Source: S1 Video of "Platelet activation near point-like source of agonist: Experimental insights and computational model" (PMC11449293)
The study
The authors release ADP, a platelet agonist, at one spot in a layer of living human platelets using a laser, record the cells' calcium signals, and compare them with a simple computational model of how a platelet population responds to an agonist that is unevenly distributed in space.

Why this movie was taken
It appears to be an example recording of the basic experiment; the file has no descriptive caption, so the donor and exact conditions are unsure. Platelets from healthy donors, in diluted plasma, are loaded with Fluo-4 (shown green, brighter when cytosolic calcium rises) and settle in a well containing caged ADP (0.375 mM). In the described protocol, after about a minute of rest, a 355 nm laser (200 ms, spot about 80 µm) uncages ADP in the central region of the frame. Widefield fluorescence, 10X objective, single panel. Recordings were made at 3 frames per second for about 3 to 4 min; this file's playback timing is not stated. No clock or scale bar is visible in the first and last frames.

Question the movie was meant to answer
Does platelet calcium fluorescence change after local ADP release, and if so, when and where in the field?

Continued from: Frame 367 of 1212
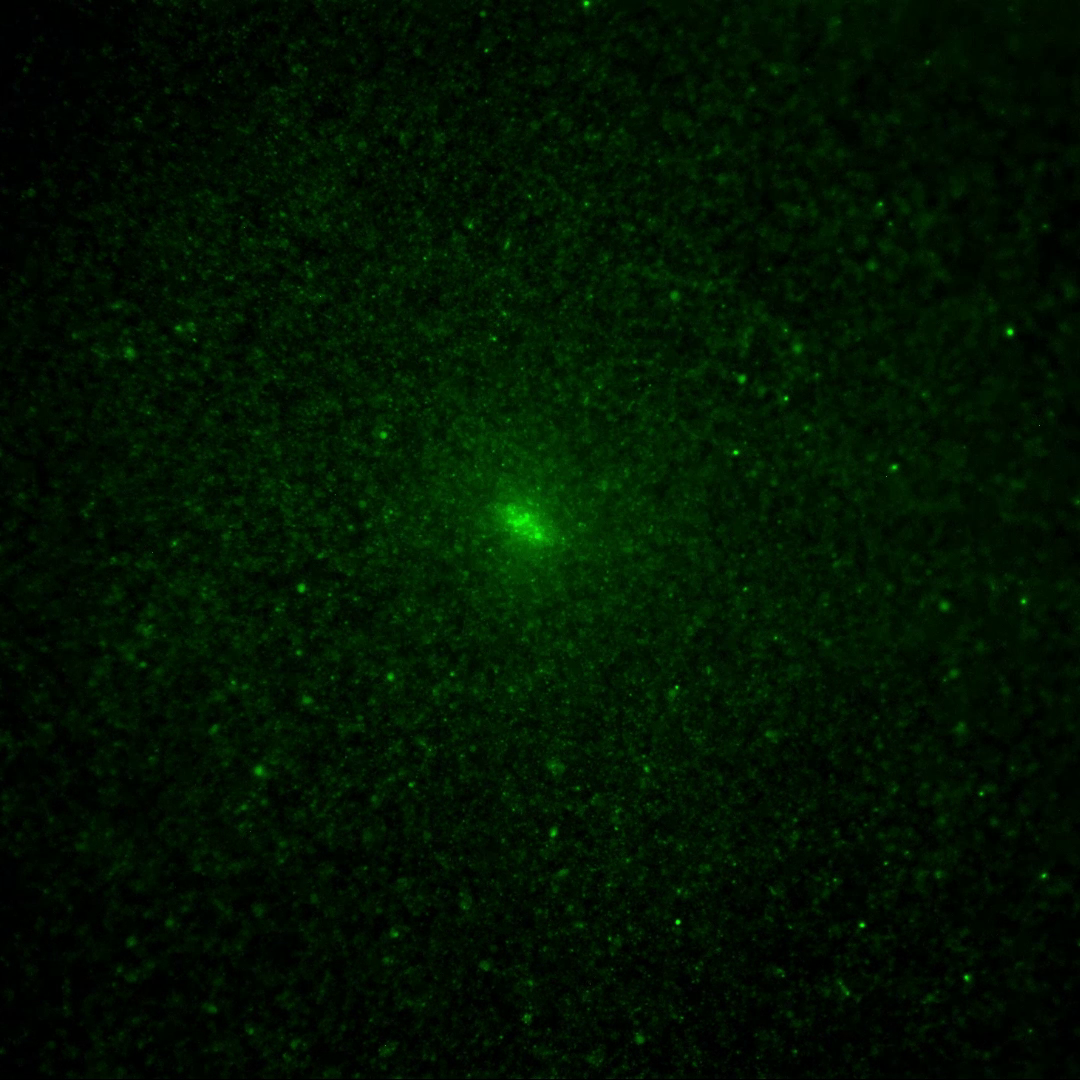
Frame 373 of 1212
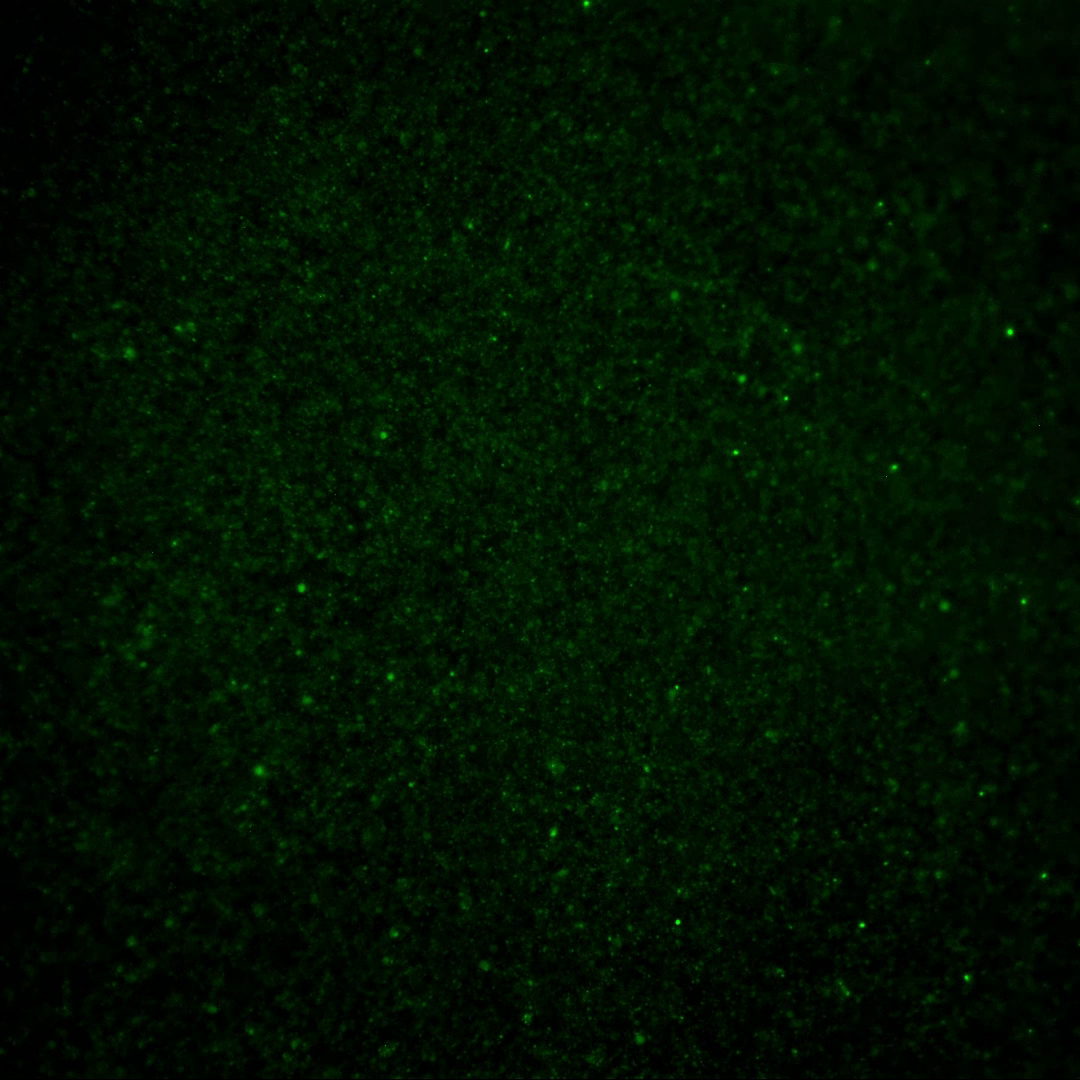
The central platelets have probably just been exposed to ADP, but they have not yet raised their calcium. The file shows each camera image for about six frames, so the flash occupies a single image, still visible in frame 370, and its true duration is unresolved. In the next image, by frame 373, patch and halo are gone together and the centre is back to its pre-flash level. A uniform brightening confined to one image fits laser-excited light. A real calcium rise should outlast the pulse and fall gradually as SERCA and plasma-membrane pumps clear it, as the earlier spontaneous transients did.

The irradiated platelets leave neither a dark patch nor a persistently bright one, so gross Fluo-4 bleaching or immediate, massive calcium entry from light damage looks unlikely. Subtler injury cannot be excluded.

The layer is now probably in its latent period: freed ADP, itself invisible here, is diffusing outward and binding P2Y1, while Gq and phospholipase C build up IP3 toward the threshold for store release. The long-bright aggregates farther out are unchanged.

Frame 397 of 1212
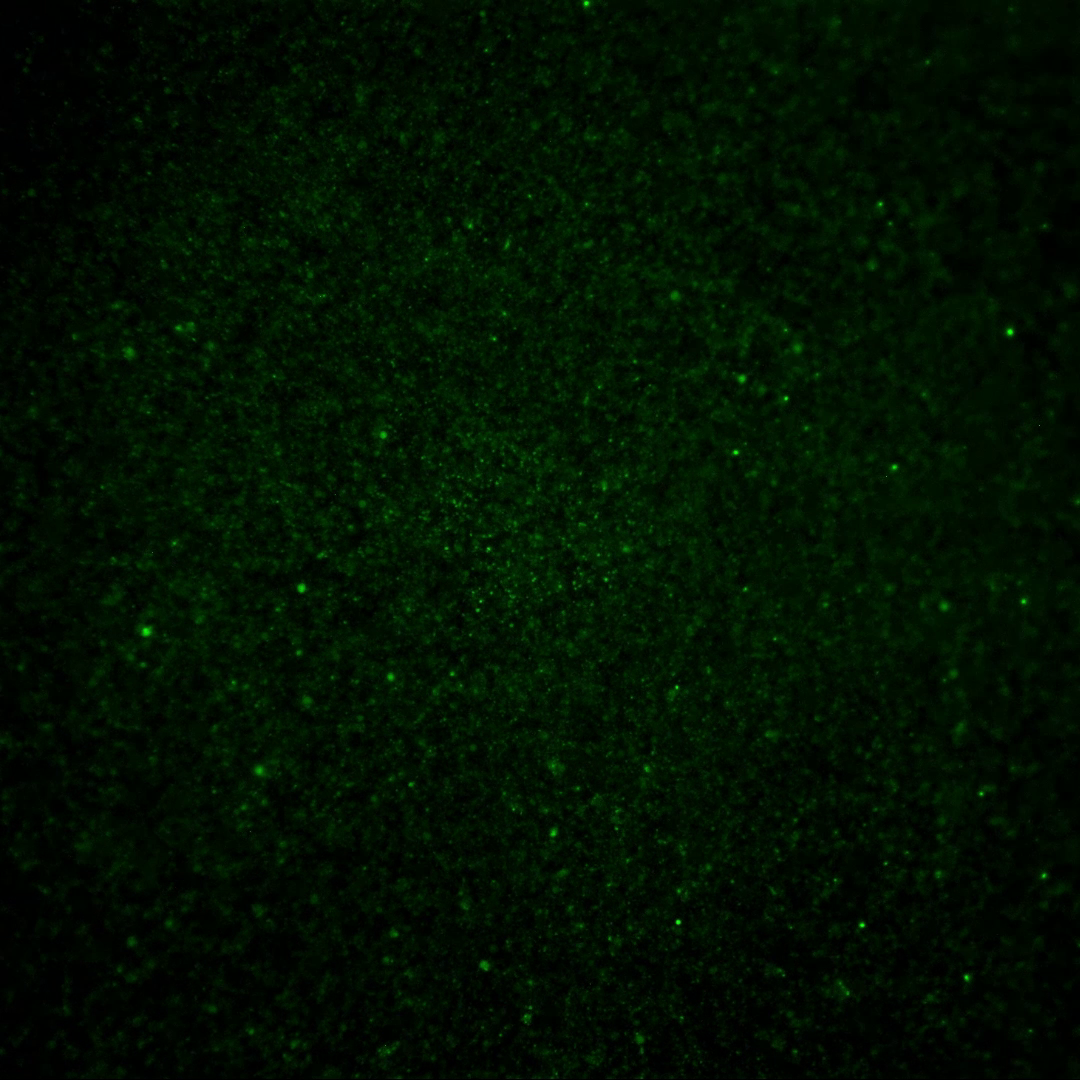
The central platelets are now answering the freed ADP with a calcium rise of their own, and the rise starts in the irradiated core and moves outward. The core's mean Fluo-4 signal leaves its baseline by frames 379-382, only two camera images after the flash. Platelets just around it follow by about 388 and those about one and a half flash-lengths from the centre by 394. By 393-397 many separate cells stand out, with dim neighbours between them. This growing, cell-by-cell signal supports reading the smooth flash as laser light. A lag of roughly 10-15 frames in the core fits the time P2Y1, Gq and phospholipase C need to build up IP3 and trigger store release.

The centre-out order is what diffusing ADP predicts, since cells farther away meet it later and at lower dose. ADP freed in place by weak, scattered laser light, answered more slowly at low dose, could give a similar order. The patchiness probably reflects platelets differing in receptor number, store filling or threshold. A focus change is unlikely because the long-bright cells nearby look the same.

One aggregate far out to the left also switches on by frame 397, with quiet platelets between it and the centre, so it is probably another spontaneous transient.

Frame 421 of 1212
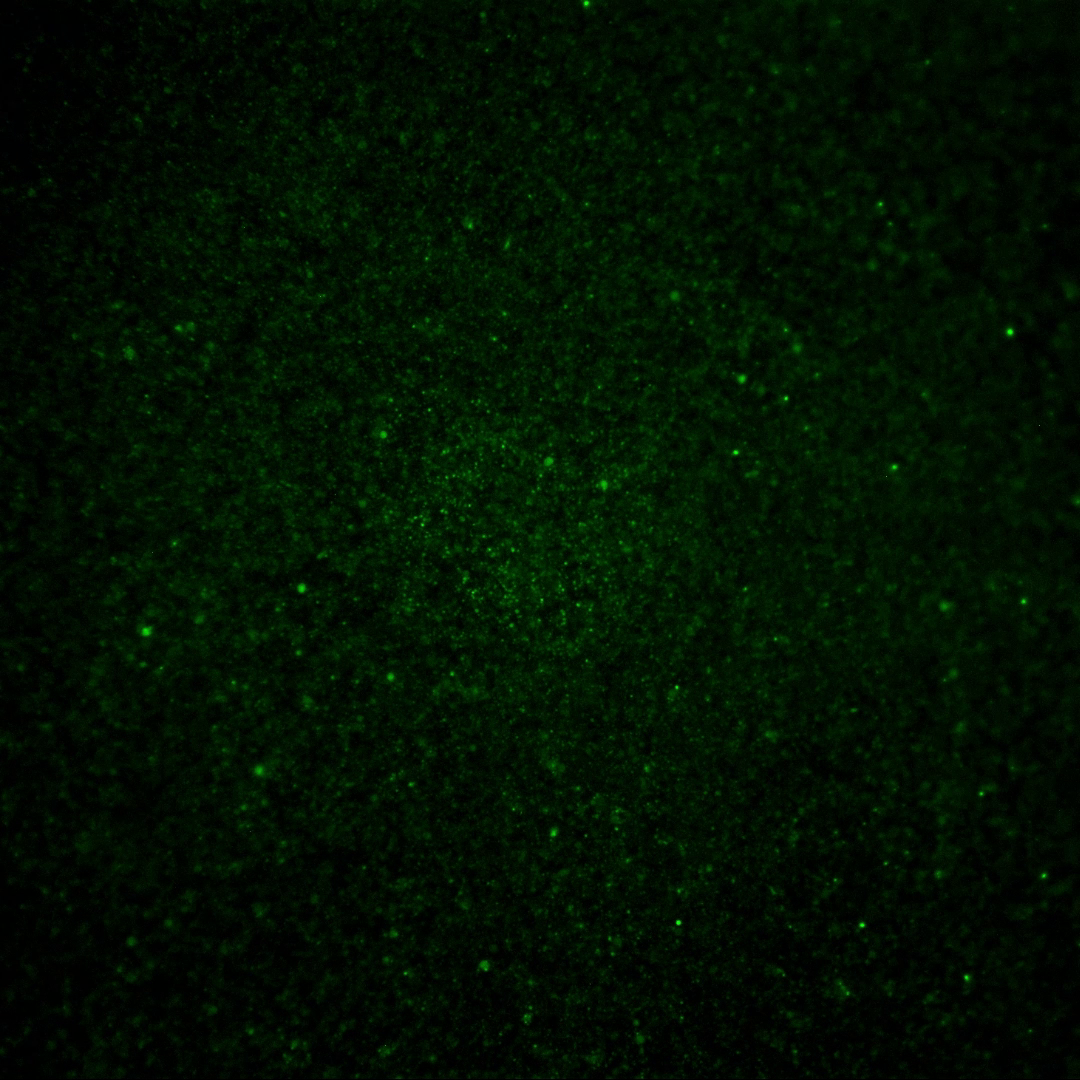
The calcium response is strengthening and spreading outward as more platelets cross their activation threshold. Between frames 397 and 421 the scattered responders become a dense cluster with a higher Fluo-4 signal, and its ragged edge moves out gradually, with cells on the left flank among the later recruits. Recruitment well beyond the flash's compact core makes direct light injury a poorer explanation and favours diffusing ADP acting through P2Y1.

The spread need not track ADP alone: platelets receiving less ADP probably take longer to build up IP3, so the edge also reflects their longer latency. Secreted ADP or thromboxane could add to it, but the gradual, patchy advance does not require a relay.

Two small aggregates in the upper part of the cluster also brighten, one clearly by frame 409 and the other mostly by 417-421, probably joining the same response. Platelets farther out remain at baseline, so the stimulus is still local.

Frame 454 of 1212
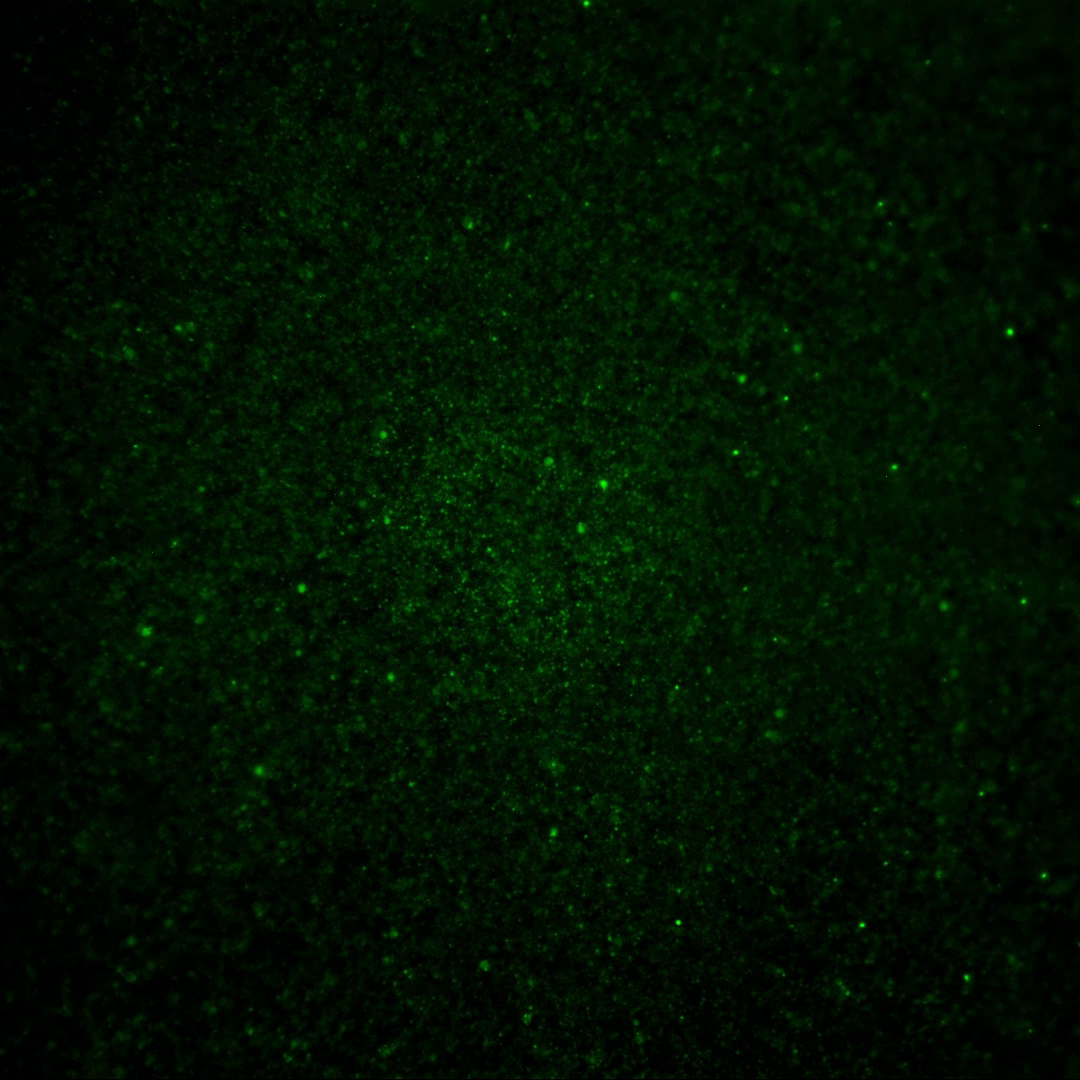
The calcium response is still growing and moving outward, even as many of the first responders begin to come down. By frame 454 the summed Fluo-4 rise has nearly doubled since 421, and the responding area reaches more than three flash-lengths from the centre on all sides. About four in ten of the cells that were bright around 418 have lost over half their rise by 454, while newly recruited cells outnumber them. The early cells are probably clearing calcium through SERCA and plasma-membrane pumps as ADP dilutes and P2Y1 desensitizes, and the outer ones start later because ADP reaches them later and at lower dose.

The irradiated core has stopped rising, and it levels off lower than the platelets around it. The highest local dose may desensitize P2Y1 fastest there, but light damage is also possible.

A small aggregate right of centre and a platelet or aggregate at the left edge of the cluster both light up by frame 443. The left one is already fading by 454, while the aggregate persists. One of the two upper aggregates keeps gaining signal as the other dims slightly.

The front is gradual and patchy, and each farther ring responds more weakly, so a self-sustaining relay still looks unnecessary.

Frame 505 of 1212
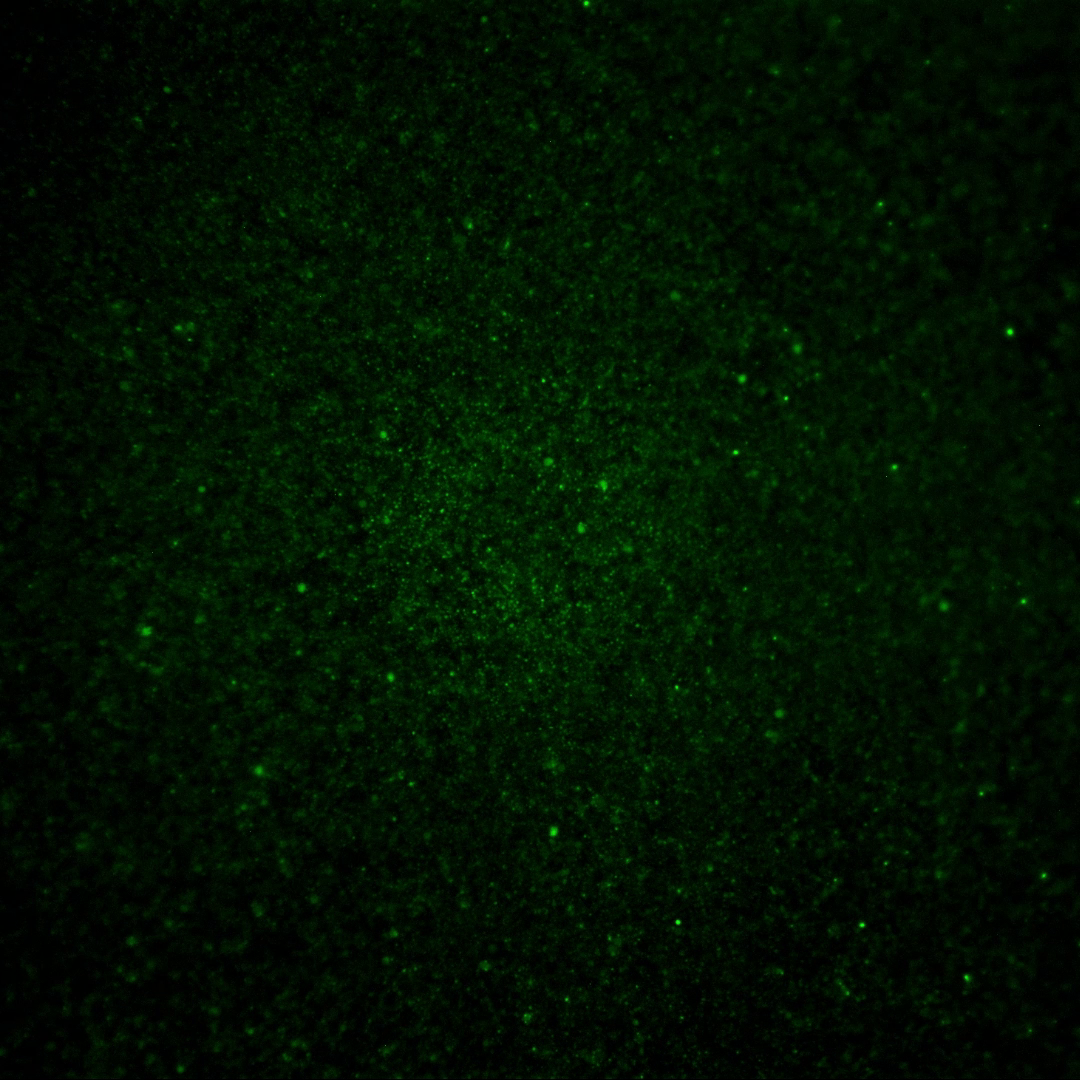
The platelet population is still adding calcium signal, but more and more slowly, because new responders at the rim outnumber the early ones that are finishing. The summed Fluo-4 rise grows by about a third between frames 454 and 505. Weak recruits now lie about four flash-lengths from the centre, and the advance has slowed: the response takes some 30 frames to cover a step that took 12 frames near the core. Slowing and weakening with distance are what a diluting, diffusing agonist predicts, whereas a relay that renews its own ADP should keep its speed and strength.

Within the cluster, cells take turns. Most of the early bright specks have lost over half their rise by 505 and others replace them. Some single cells rise, fall and rise again, so repeated IP3-driven release contributes, with store-operated entry probably refilling the stores; many others are first responders with long latencies.

The irradiated core already declines slightly while the ring around it holds its highest level. One of the upper aggregates loses signal steadily, so it too probably clears calcium, whereas one below the cluster gains sharply.

If the flash came after about a minute of rest, playback is near six frames per second and the response has lasted roughly 20 seconds.

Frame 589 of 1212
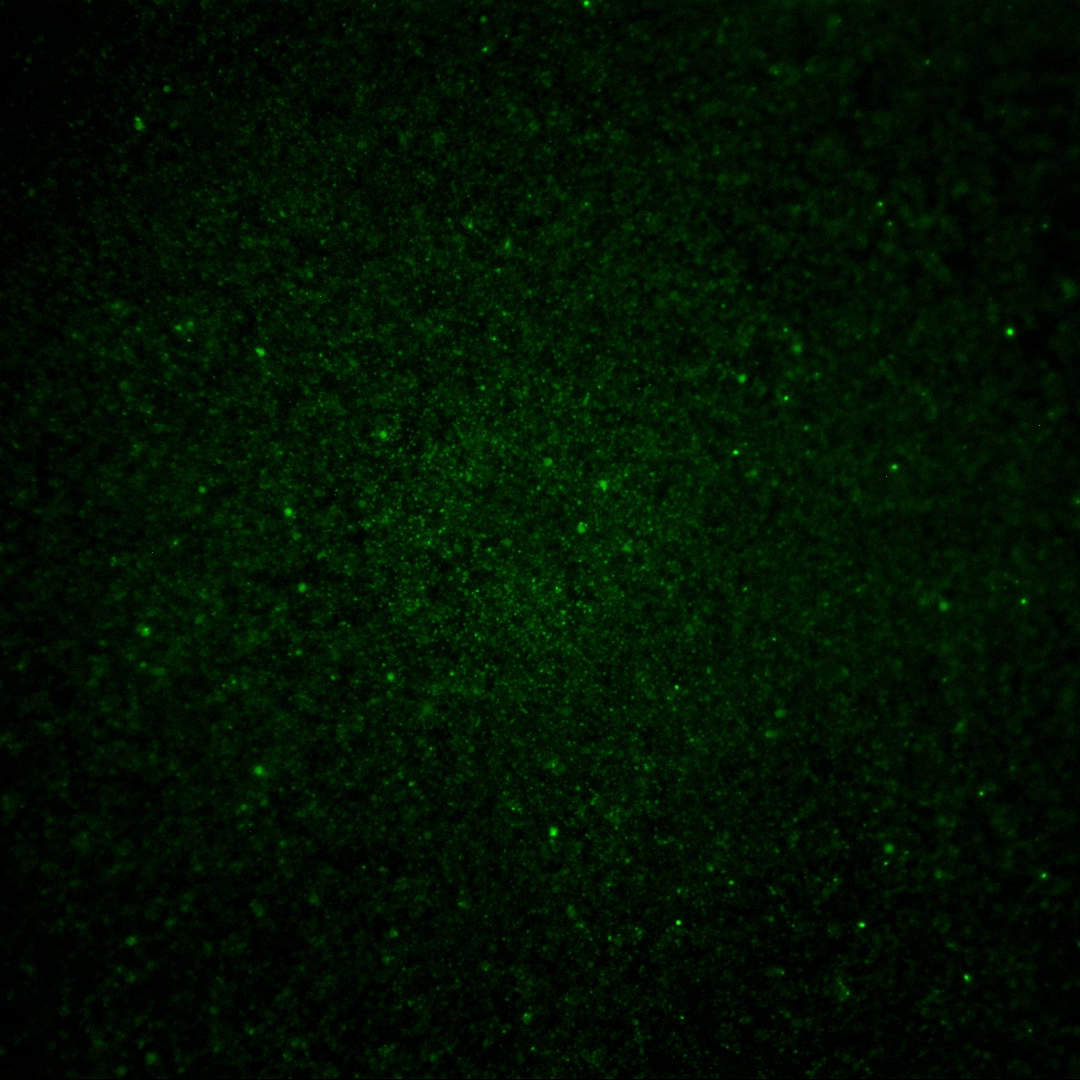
The platelet population reaches its greatest calcium response in this interval, with decline at the centre balanced by slow, weak recruitment at the rim. The summed Fluo-4 rise peaks around frame 560, roughly 30 seconds after the flash at the estimated rate, and is still near that level at 589. The irradiated core is losing signal, the ring around it only begins to, and platelets some four to five flash-lengths out gain a little, most on the lower right. In the centre, ADP is probably diluting or being hydrolysed in plasma while P2Y1 desensitizes, so pumps overtake release and store-operated entry; at the rim, low-dose ADP is probably still arriving.

Three small aggregates to the left light up in turn: the farthest, near the upper-left edge, by frame 533, one beside the left flank by 547-560, and one above that by 589. The first had fired a similar transient long before the flash, and it fires before the two nearer the centre while the platelets between them stay dim, so spontaneous firing explains it best. Weak ADP could have helped the nearer two reach threshold.

The upper aggregate at the right of the cluster stops falling and begins to rise again by 589, while the long-active cell left of centre slowly dims.

